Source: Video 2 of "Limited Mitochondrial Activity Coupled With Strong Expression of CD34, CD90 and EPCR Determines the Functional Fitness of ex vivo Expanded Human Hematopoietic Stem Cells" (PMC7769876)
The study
The authors culture CD34+ cells from human umbilical cord blood with cytokines alone or with cytokines plus valproic acid (VPA). They examine surface markers, gene expression, mitochondrial membrane potential and stem-cell function, in bulk and in single cells.

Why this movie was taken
It is the cytokine-only control, without VPA; a companion movie shows the VPA condition. CD34+ cells were penned at random as single cells in the wells (pens) of a Beacon nanofluidic chip and kept at 37°C with medium flowing through. The medium contains SCF, FLT-3 ligand, TPO and IL3. The movie follows one representative well over the 7-day culture. The view is greyscale and appears to be brightfield, with no marker colour visible; neighbouring wells are partly in view. Images were acquired every 2 h, but the file has only 29 frames, so the interval between frames is not certain. No clock or scale bar is visible. The condition is identified from the file number, as the frames carry no label.

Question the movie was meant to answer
What happens over the culture period in a well seeded with a single cell and given cytokines alone?

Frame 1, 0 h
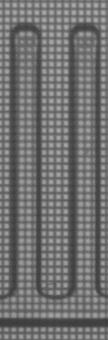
A single human cord blood CD34+ cell has been penned in a nanofluidic chamber, to be followed as it survives, divides or dies on cytokines alone. CD34+ cells are a mixture of rare stem cells and many more committed progenitors, so a cell penned at random is more likely to be a progenitor. In other work, SCF (through KIT), FLT-3 ligand, TPO (through MPL) and IL3 support survival and draw these mostly quiescent cells into cycle. In one time-lapse study of cord blood CD34+ cells the first division came at 35-80 h and later cycles took about 20-22 h (PMC5531424). Without VPA, a histone deacetylase inhibitor, this well gives the baseline for that response.

The pen is the U-shaped space between two arched dividers, closed at its base and open at the other end toward the flow channel, so nutrients and cytokines probably reach the cell mainly by diffusion while it stays sheltered from flow. Descendants should therefore accumulate in the pen, although motile cells could leave.

No colony is present at the start. One faint body, about a cell across, lies just above the closed base of the central pen and is probably the founder; the rest of the pen is empty. An unstained cell gives little contrast against the chip's grid, so its lineage and viability cannot be read here.

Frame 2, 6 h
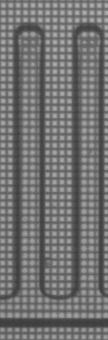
The penned founder has not divided by 6 h but has already moved: a single body now lies beside one side wall of the central pen, about one-eighth of the way up from the closed base and roughly two cell diameters from its probable position at 0 h. A move like this with no second cell fits a cell still in the lag before first division. Cord blood CD34+ founders are known to polarise and start crawling within a few hours of culture while their first cycle is still long (PMC5531424), although passive drift cannot be excluded from one displacement.

The lag fits what is known of these cells. Many start in G0 or early G1 and, once cytokines engage KIT, FLT3 and MPL, must grow, raise their metabolism and pass the G1 restriction point before copying their DNA. None of those internal steps can be seen in an unstained cell, so quiescence and early activation would look alike here.

The only other feature, a faint mark on the neighbouring divider, has kept its place and lies outside the pen, so it belongs to the chip.

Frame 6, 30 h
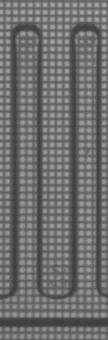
The founder is alive and moving, and it has probably just completed its first division. It stays in roughly the lowest eighth of the pen: beside one side wall at 6 and 12 h, a clear, rounded body in the middle of the pen's width by 18 h, and deeper, toward the opposite side, by 24 h.

Because the base is sheltered from flow, the wandering probably reflects amoeboid crawling, known in CD34+ cells, although passive drift remains possible. By 30 h the disturbed area is broader and looks like at least two cell bodies close together, suggesting division after 24 h. That would be early, since in another time-lapse study no cord blood CD34+ cell had divided by 24 h and the median was 58 h (PMC5531424); it would fit a progenitor already close to leaving G0 when cytokines arrived. Faint outlines make the count uncertain, and a single spread cell could look similar. Mitosis itself was not captured.

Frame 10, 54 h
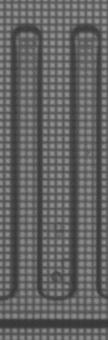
The founder has divided: by 36 h two separate cells lie in the lower pen, about three cell diameters apart, which supports the division suspected at 30 h. Both daughters persist and keep moving. At 42 h one looks drawn out along a side wall while its sister is near the base, and by 48 h both are close to the closed end. Their separate, changing paths favour active crawling over shared drift, probably driven by actin-based polarisation, though identities cannot be tracked across 6 h gaps.

At 54 h the well holds at least three cells and more likely four: a distinct rounded cell near the base, two paler bodies beside it along one wall, and a fainter one farther up the pen. Two clear cells at 48 h and four at 54 h would mean that both daughters divided within a few hours of each other, about a day after the first division. Near-synchronous sister divisions and a cycle much shorter than the first would suit a clone that cytokines have brought out of G0. Growth is still modest, and appearance cannot distinguish self-renewal from differentiation.

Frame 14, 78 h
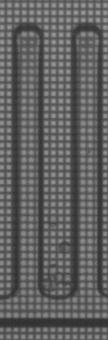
The founder's descendants have kept dividing, and the well now holds a small clone of about seven or eight cells, up from probably four at 54 h. About five bodies can be counted at 60 and 66 h. By 72 h eight faint outlines are spread along the lower half of the pen. At 78 h at least seven are visible, several of them crowded together at the closed end with a dark rounded cell and a fainter one above, so the apparent loss of one is probably overlap. Four cells at 54 h and eight at 72 h mean a third round of division within about 18-24 h, in line with the 20-22 h cycles reported for cord blood CD34+ clones after their first division (PMC5531424).

The cells remain motile: one lies about halfway to the mouth at 66 h, some nine cell diameters beyond any cell seen at 60 h, yet most stay deep, and by 78 h the clone is again concentrated low in the pen. Such independent excursions fit active crawling. I see no clear sign of death, and cell fate remains unreadable.

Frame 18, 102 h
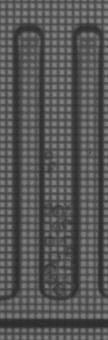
The clone keeps expanding, to probably fifteen or more cells, about twice the seven or eight at 78 h. One doubling in roughly a day suggests that cycling continues at about the pace set by the second and third divisions, without clear evidence of further shortening. About nine cells can be made out at 84 h and about a dozen by 90 h, when overlapping bodies fill the lower third of the pen. Overlap and faint outlines make the count approximate.

Cells also move outward: at 96 h one rounded cell lies alone about halfway to the mouth, and at 102 h two lie slightly farther out by the opposite wall, while the main group reaches about a third of the way up. Crowding may contribute, but the gap of several cell diameters between these cells and the group argues for active crawling rather than simple pushing. Cells differ in contrast but not clearly in size, so appearance gives no sign of which are preparing to divide or differentiating. I see no clear death.

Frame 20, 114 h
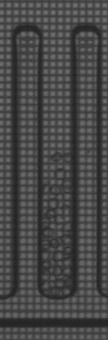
The clone has grown into a crowded colony that occupies roughly the closed half of the pen, probably between twenty and thirty cells compared with fifteen or more at 102 h. That gain fits continued cycling at about the earlier pace, with no need for a burst of synchronous division. The area covered by cells rises by about a sixth between 102 and 108 h and hardly at all from 108 to 114 h, while sharper contrast at 114 h makes outlines easier to see, so the colony's sudden look of crowding overstates growth.

The cells redistribute as they multiply: at 108 h they lie loosely up the pen, filling the gap that had separated the two outer cells from the group and leaving part of the base fairly clear. By 114 h, closely packed outlines fill the base too. The outermost cells remain about halfway out and the mouth half looks empty, so I see no evidence of cells leaving. No death is evident, and stemness remains unreadable.

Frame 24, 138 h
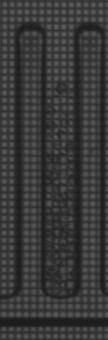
The colony keeps expanding toward the pen mouth, through both proliferation and migration. Its leading cells advance from about halfway out at 114 h to nearly two-thirds at 120 h, about three-quarters or slightly more at 126 h and just over four-fifths by 132 h. The area covered by cells grows by about 60% from 114 to 132 h while the base stays populated throughout, so the clone has not simply shifted outward and must probably have gained cells. Overlap prevents a reliable count, and because the outer cells are sparse, occupied length overstates growth. Continued division is likely, but its rate cannot be read.

By 138 h the front has stopped advancing: a conspicuous rounded cell leads at about three-quarters of the way out, with a few fainter neighbours close behind and a denser colony below. An edge made of a few loosely spaced cells again favours crawling over pushing by crowded neighbours. The outermost bodies seen at 132 h may have crawled back or left; the space they occupied is now clear. I see no exit into the channel and no clear death.

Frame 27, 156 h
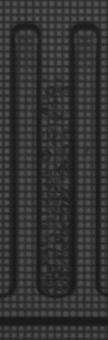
The clone appears to be filling in behind its leading edge rather than pushing farther out. The outer band seen at 138 h becomes somewhat more populated: by 144 h several clear bodies span the pen just behind the leading cell, and by 150-156 h cells extend almost continuously from the base to about three-quarters of the way out. Because the base and middle stay crowded, division has probably continued along with outward crawling, but overlap prevents a count or a rate, and a pen already covered in cells would look much the same whether division slowed or not.

The edge itself only fluctuates. A rounded cell reaches about four-fifths at 150 h, and by 156 h most of the outermost cells are back near three-quarters. This suits back-and-forth amoeboid movement better than steady pushing by crowded neighbours, and it makes retreat a plausible explanation for the cells lost from view after 132 h. Unseen departures between frames remain possible. Mitosis and differentiation cannot be told apart, and no death is clear.

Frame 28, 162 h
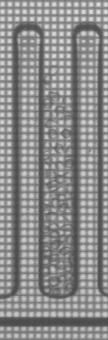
The clone remains a dense, living colony, and a few cells have again moved out ahead of it. At 156 h most of the outermost cells lay about three-quarters of the way to the mouth. By 162 h one or two small bodies sit at four-fifths or slightly beyond, close to one side wall, with clear space across the rest of the pen at that depth. An edge led by a few cells along one wall fits individual crawling, perhaps guided by wall contact, better than a crowd pushing outward. It is still within the back-and-forth range seen since 132 h.

Behind them, cells are more loosely spread in the outer half, where single rounded outlines can be made out, and tightly packed toward the base. Those rounded cells are all of similar size, so none stands out as enlarged for mitosis or by differentiation. Further division is likely but cannot be measured, since the much brighter view makes outlines clearer than at 156 h. I see no clear death or exit, and stemness remains unreadable.

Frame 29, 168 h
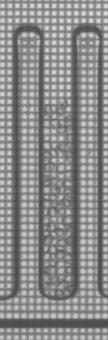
The clone ends the week as a crowded colony filling about three-quarters of the pen, and its outermost cells have drawn back. The scouts near four-fifths at 162 h are gone from that depth, leaving clear space toward the mouth and a fairly even front across the pen. Retreat toward the group fits the back-and-forth crawling seen since 132 h, although one or two cells could have left unseen between frames.

Cells remain packed from base to front, with no clear death. At least about forty can be made out and overlap hides more, so the clone probably numbers many tens of cells, which would need roughly six rounds of division from one founder, mostly after the first day. Cytokines alone therefore accompanied vigorous proliferation in this well, probably through sustained cycling of a progenitor. Whether any descendant remains a stem cell needs markers or functional tests.

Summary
One cord blood CD34+ cell, sheltered in a pen fed mainly by diffusion, was drawn into cycle, probably by SCF, FLT-3 ligand, TPO and IL3, and founded a motile clone. The founder is probably the faint body at the closed base at 0 h; it wanders within the lowest eighth of the pen during the first day. It probably divides between 24 and 30 h, and two separate cells are visible by 36 h. Probably four cells are present at 54 h, about eight at 72 h, fifteen or more at 102 h and between twenty and thirty at 114 h, roughly one doubling every 20-24 h. The colony then crowds the closed half, and later counts are unreliable. Crawling and continued proliferation carry the clone outward: its edge reaches just over four-fifths of the pen by 132 h, after which it fluctuates while cells fill in behind. At 168 h a dense colony, probably many tens of cells, fills nearly three-quarters of the pen. No clear death was seen.

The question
With cytokines alone, the single cell survived, divided repeatedly and produced a crowded clone within 7 days. The movie answers this clearly for proliferation in this well: a lone faint cell at 0 h, two by 36 h, a multicellular group at 102 h, and a dense colony at 156 and 168 h. It answers only partly how fast, because overlap and changing brightness prevent exact counts, and times assume evenly spaced frames. It does not show whether stem cells were kept or lost, since unstained cells reveal neither CD34 nor function. The companion VPA well ends with a visibly sparser colony, but it seems to hold more than one body in its first frames, and one well per condition cannot show what VPA changes or how typical this clone is.

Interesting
First, the cells move from the first day, and isolated cells travel well ahead of the group (66, 96 and 102 h). This suggests intrinsic amoeboid crawling, as reported for cord blood CD34+ founders, which polarise and move within hours (PMC5531424). I am fairly confident of movement, less of its mechanism; minute-scale tracking with actin or myosin inhibitors, and fixed beads as a drift control, would test it.

Second, the edge stalls and retreats at roughly three-quarters to four-fifths of the pen after 132 h, while the outer band fills. Cells might avoid the mouth, follow secreted factors, or be lost to flow there. The stall is fairly clear, its cause speculative; varying flow, blocking CXCR4 and imaging the mouth would separate these.

Third, the founder probably divides by about 30 h, earlier than the 35-80 h reported in another time-lapse study, yet its descendants then double at close to the 20-22 h cycle found there (PMC5531424). The founder may have been a progenitor already near G0 exit, or the cytokine mix, or time in culture before the first frame, may have shortened the lag. Confidence is moderate, since the frame interval is inferred; many wells with a clock and a FUCCI cell-cycle reporter would test it.

